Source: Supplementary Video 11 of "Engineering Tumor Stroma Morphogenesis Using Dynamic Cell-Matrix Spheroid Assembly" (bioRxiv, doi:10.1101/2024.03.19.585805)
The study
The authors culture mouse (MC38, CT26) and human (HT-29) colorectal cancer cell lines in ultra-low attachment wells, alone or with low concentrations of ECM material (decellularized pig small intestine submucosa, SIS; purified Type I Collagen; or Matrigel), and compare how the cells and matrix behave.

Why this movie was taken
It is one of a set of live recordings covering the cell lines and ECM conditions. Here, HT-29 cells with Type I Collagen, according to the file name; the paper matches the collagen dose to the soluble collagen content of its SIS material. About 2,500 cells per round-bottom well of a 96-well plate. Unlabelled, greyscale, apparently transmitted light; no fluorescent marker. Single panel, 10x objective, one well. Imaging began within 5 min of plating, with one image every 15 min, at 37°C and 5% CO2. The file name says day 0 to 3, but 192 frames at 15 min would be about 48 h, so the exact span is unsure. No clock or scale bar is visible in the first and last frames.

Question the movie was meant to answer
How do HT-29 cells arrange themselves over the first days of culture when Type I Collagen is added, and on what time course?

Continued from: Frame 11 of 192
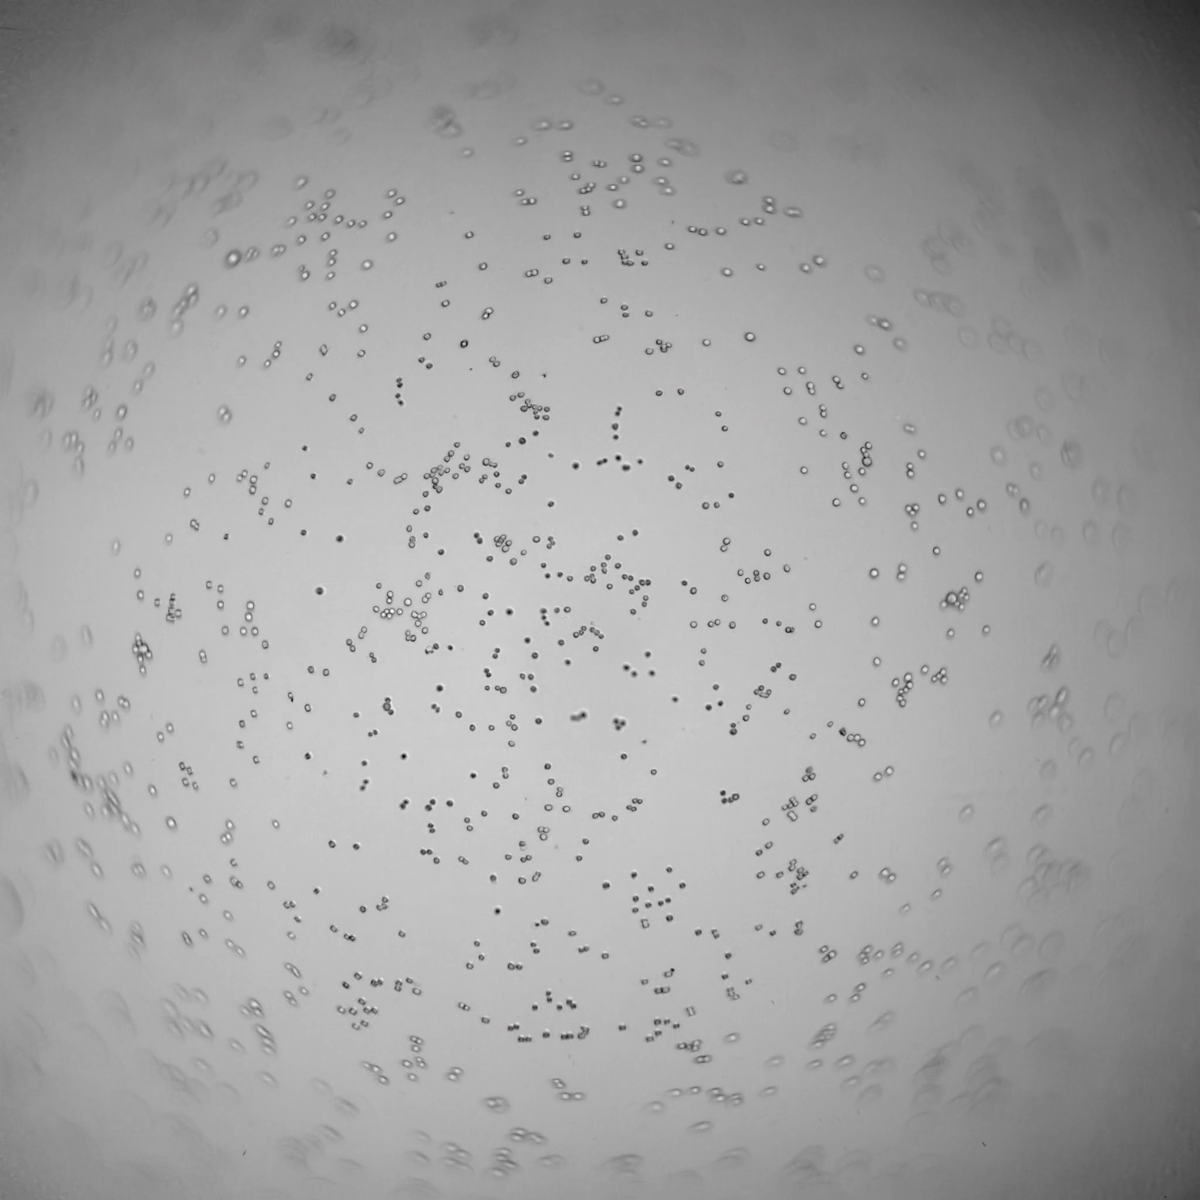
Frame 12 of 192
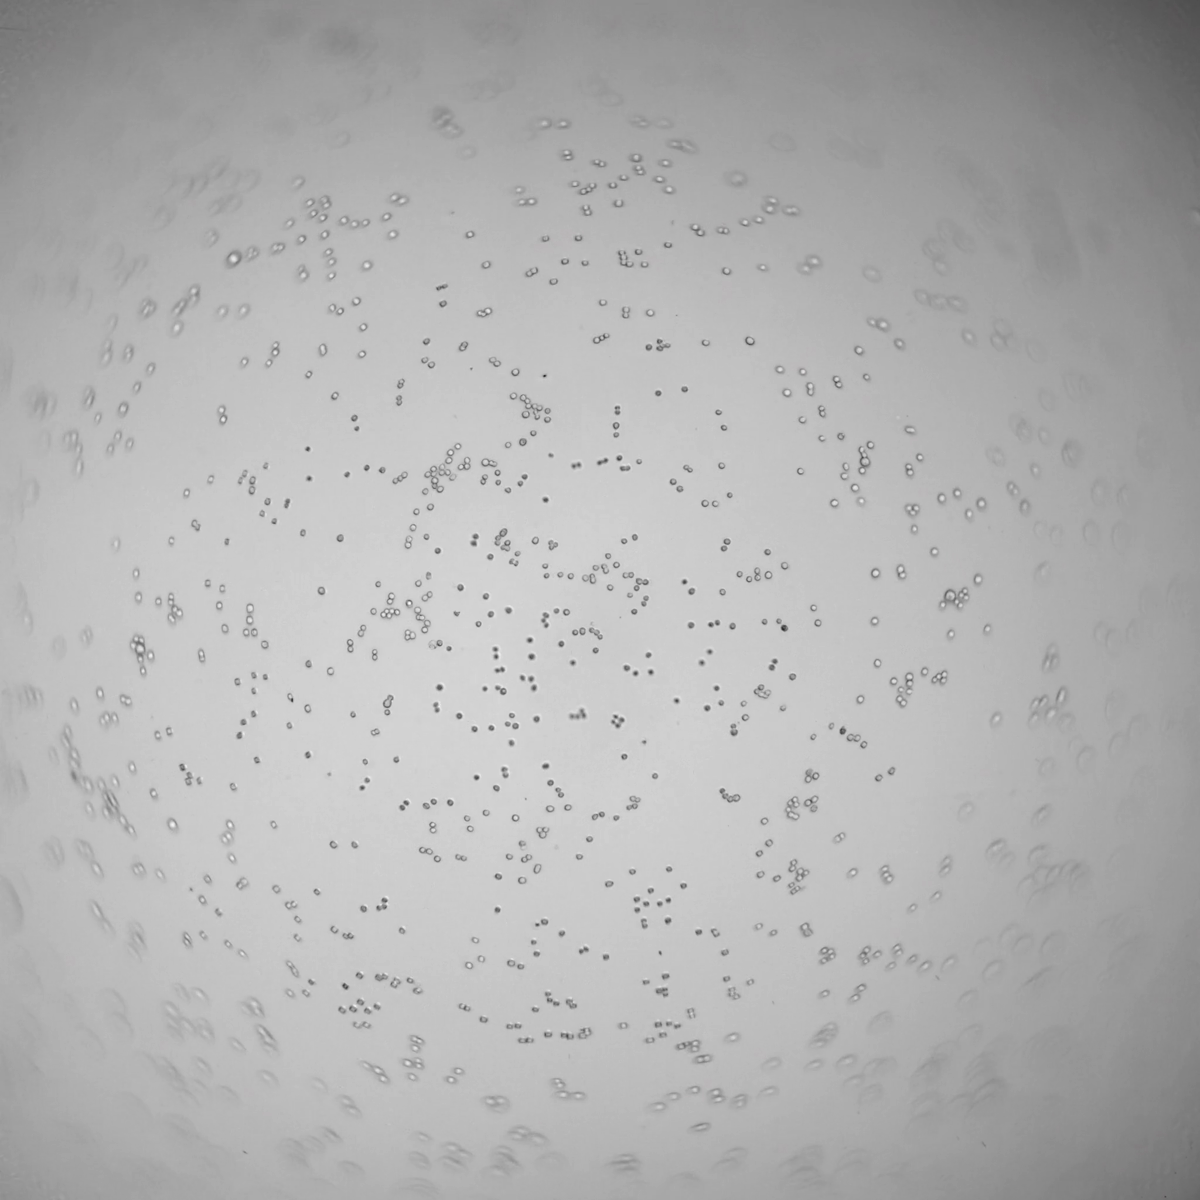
The HT-29 cells largely hold their arrangement over these 15 minutes, so at about two and three-quarter hours the population is still dispersed rather than aggregating. The branched group above the bowl's centre, the open cluster of about a dozen cells beside it and the open group lower down all keep their layout. Most singles and doublets move less than about a cell width, and the few rearrangements, such as a small clump near the centre becoming narrower, are local and share no direction.

Such stability suggests that most cells in view have finished landing and that something holds them on the slope. Gravity can gather this line: in the study's collagen-free HT-29 well the cells had slid to the bottom within about 30 minutes. A soft collagen gel or collagen coating the floor is therefore the likely restraint here, though neither is visible. Cells remain round and separately outlined, with no sign of E-cadherin-driven compaction. Two blurred central clumps now resolve into individual cells, but a small focal shift could explain that without further settling.

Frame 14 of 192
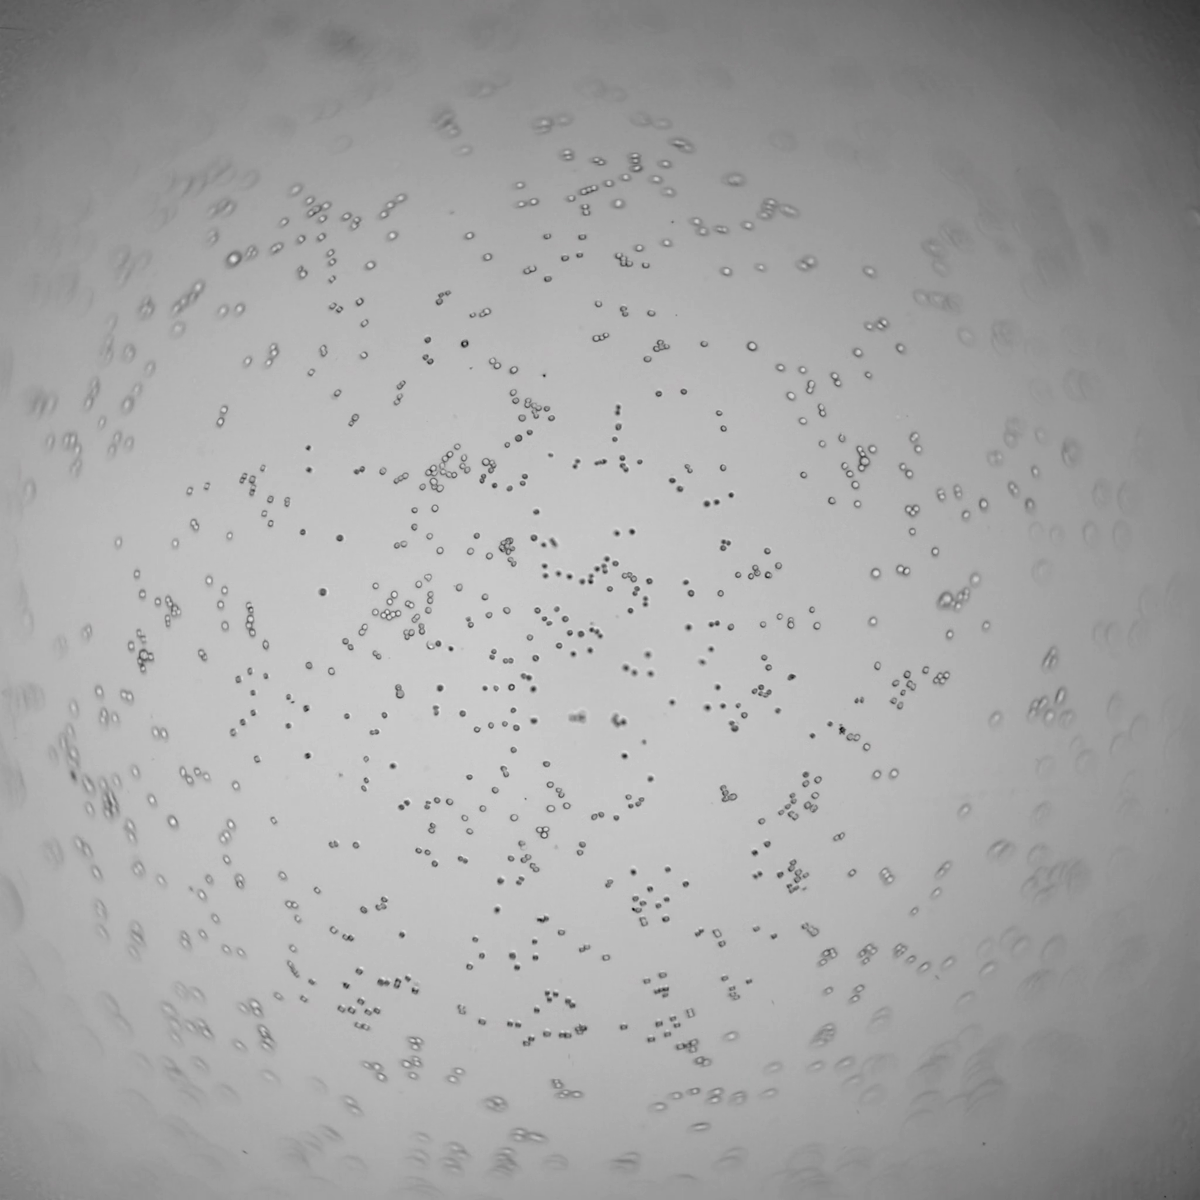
The HT-29 cells remain dispersed at about three and a quarter hours, exchanging neighbours locally without gathering as a population. Just above the bowl's centre, a small, straggling clump closes into a tighter knot and stays that way over two intervals. Nearby, a short string of cells below the branched group loosens, while the open cluster of about a dozen cells and the open group lower down keep their general layout. The knot could be an early E-cadherin-held contact, but cells slipping together or stacking would look similar, and earlier clumps have reopened.

Most neighbours still shift by no more than about a cell width, in no shared direction, so neither downslope rolling nor collagen contraction is evident. Cells remain round and individually outlined, without visible spreading. The two lowest central clumps blur again as the focal plane rises, which supports focus, rather than settling, as the reason they sharpened earlier.

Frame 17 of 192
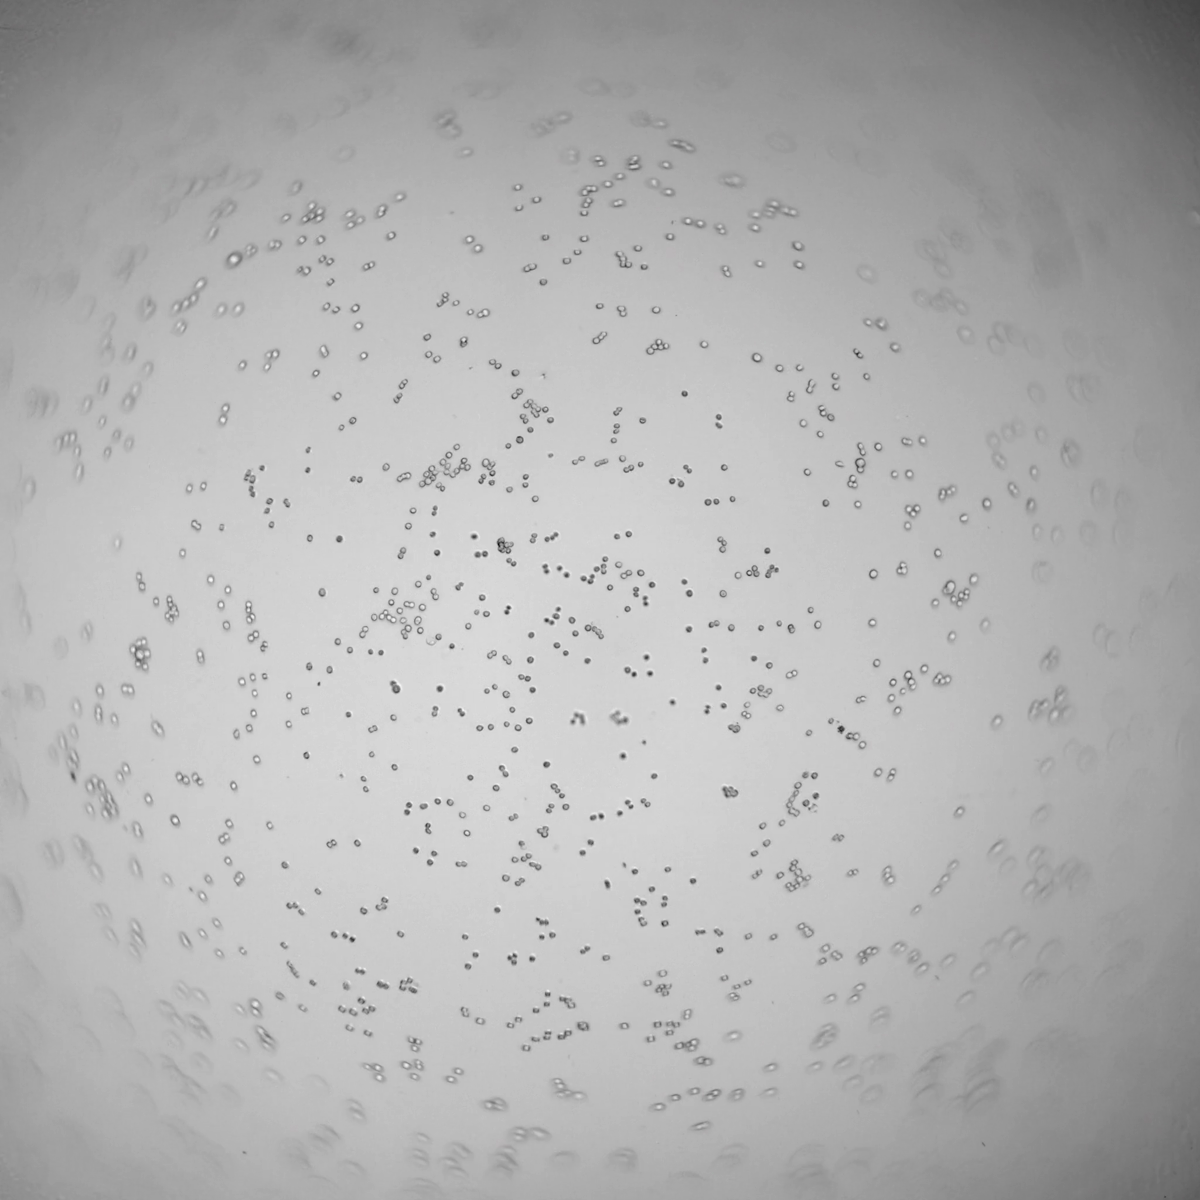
At about four hours, some HT-29 contacts are starting to last, although the population as a whole remains dispersed. The small knot just above the bowl's centre has held together throughout this interval and tightened, so its cells now overlap into a darker mass with less distinct outlines. Unlike the clumps that reopened earlier, it favours real adhesion over chance contact. E-cadherin junctions reinforced by actin are the likely basis, but stacking could also blur the outlines, so this is not yet clear compaction.

The branched group nearby has also drawn slightly closer, and a few small clumps on the bowl's walls look tighter. Other groups do not follow: one on the opposite wall loosens into a more open string, and the open group lower down stays open. Neighbouring groups and singles largely hold their places between these clusters, so any pull is local. A collagen network drawing the population inward remains unsupported, though short, invisible fibrils could help hold close neighbours.

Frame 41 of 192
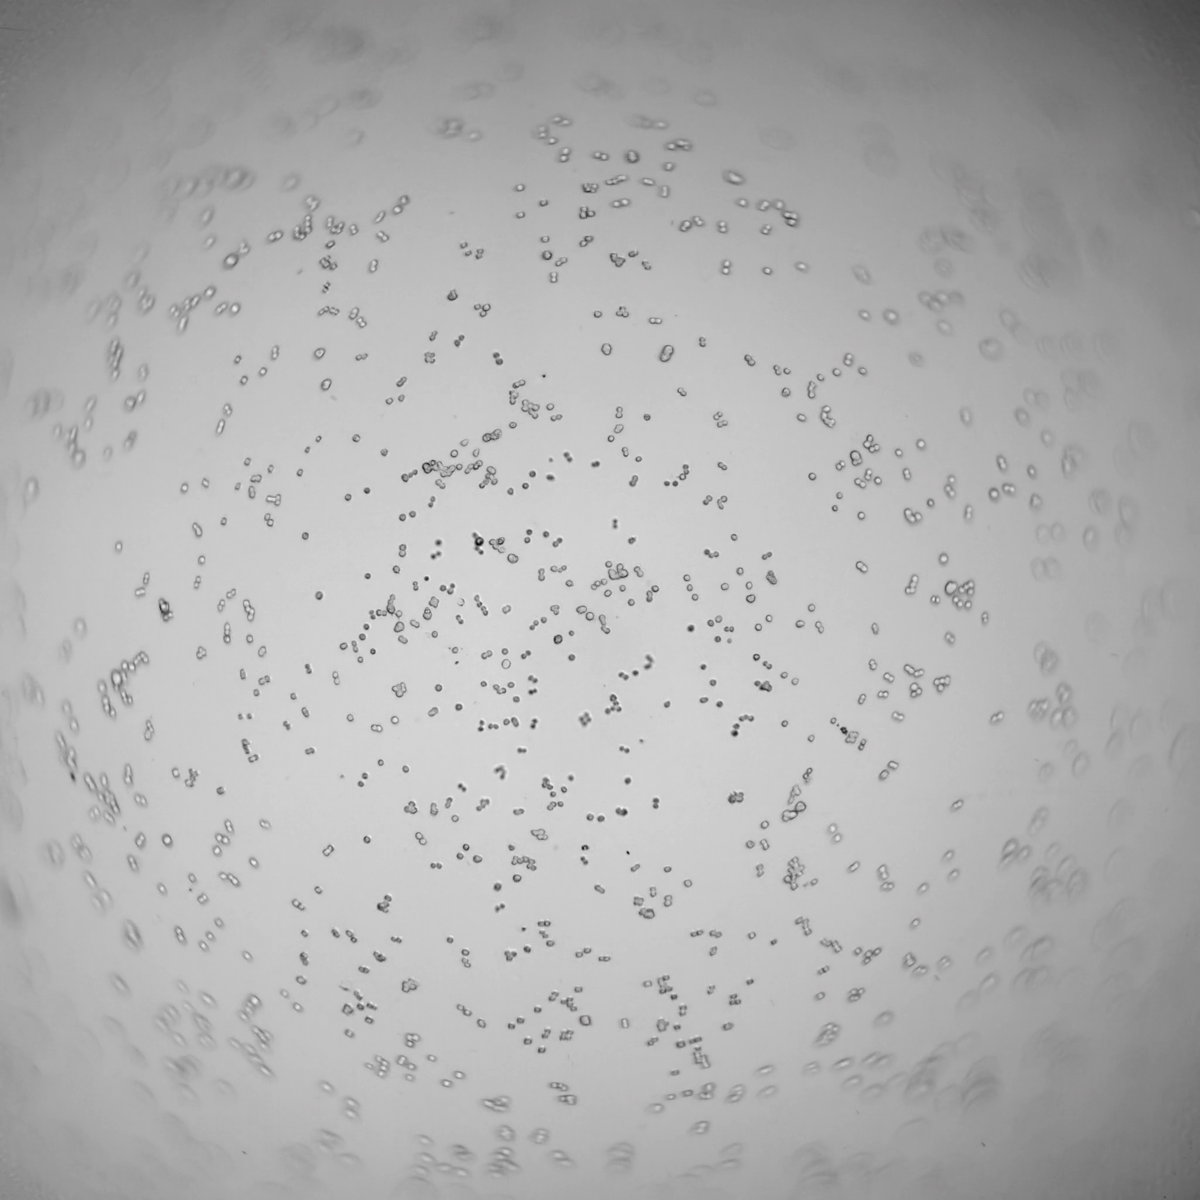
By about ten hours, HT-29 cells are dividing where they sit as well as consolidating contacts, so many now form close pairs or small groups while the population stays spread across the bowl. Isolated round cells on the floor turn into touching pairs within one 15-minute step, with no neighbour approaching; about 13 of some 32 isolated cells that can be followed do so between roughly five and ten hours. Their daughters stay attached. In other groups, neighbours' outlines become blunted and partly merged, the first widespread hint of compaction, probably E-cadherin junctions flattening cells together under actomyosin tension.

The branched group above the centre has tightened into an elongated, partly fused mass, and a small clump on the wall has condensed. The open cluster beside the branched group, however, has strung out into pairs and short chains, and the knot that held at four hours has opened into a row before partly regathering, so its adhesion was not lasting.

Spacing between groups is broadly unchanged, so collagen is not visibly drawing the population inward; invisible fibrils are probably still restraining cells on the slope.

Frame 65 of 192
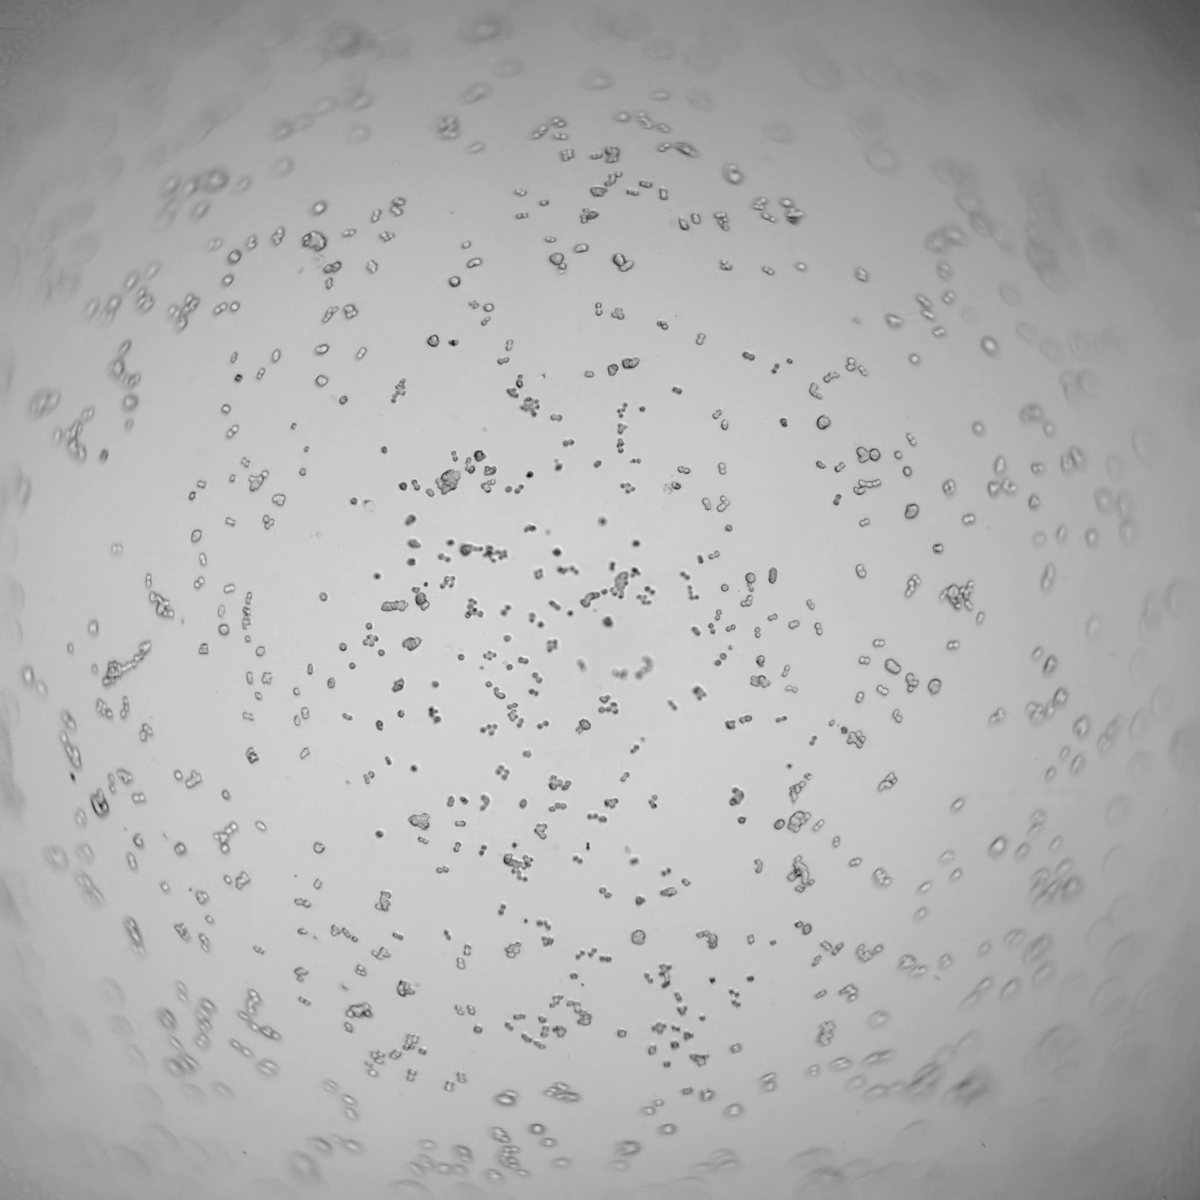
By about 16 hours, HT-29 compaction has become unmistakable, but it still works cluster by cluster, and division is feeding it. The branched group above the bowl's centre pulls together by about 12 hours and then rounds into a lumpy mass with a smoother edge, whose individual cells are hard to outline. Loose cells beside the centre likewise condense into several separate compact clumps, and some wall clumps and chains fuse. Lasting loss of cell outlines fits E-cadherin junctions maturing and actomyosin tension shrinking the exposed surface; the former knot, by contrast, remains a row.

More isolated cells become pairs without any neighbour arriving, so about four in five of the isolated cells that can be followed from five hours have now divided. Many of the small bodies are therefore young clones, not chance aggregates. One lone cell instead darkens and bursts into a pale ghost at about 12 hours, so a little death also occurs.

Clusters keep broadly the same spacing, so neither downslope collection nor a well-wide collagen contraction is evident. A few cells at the bowl's base are blurred beside sharp neighbours, so they probably sit at another height; an invisible soft collagen gel could suspend them and keep clusters apart, though this remains a guess.

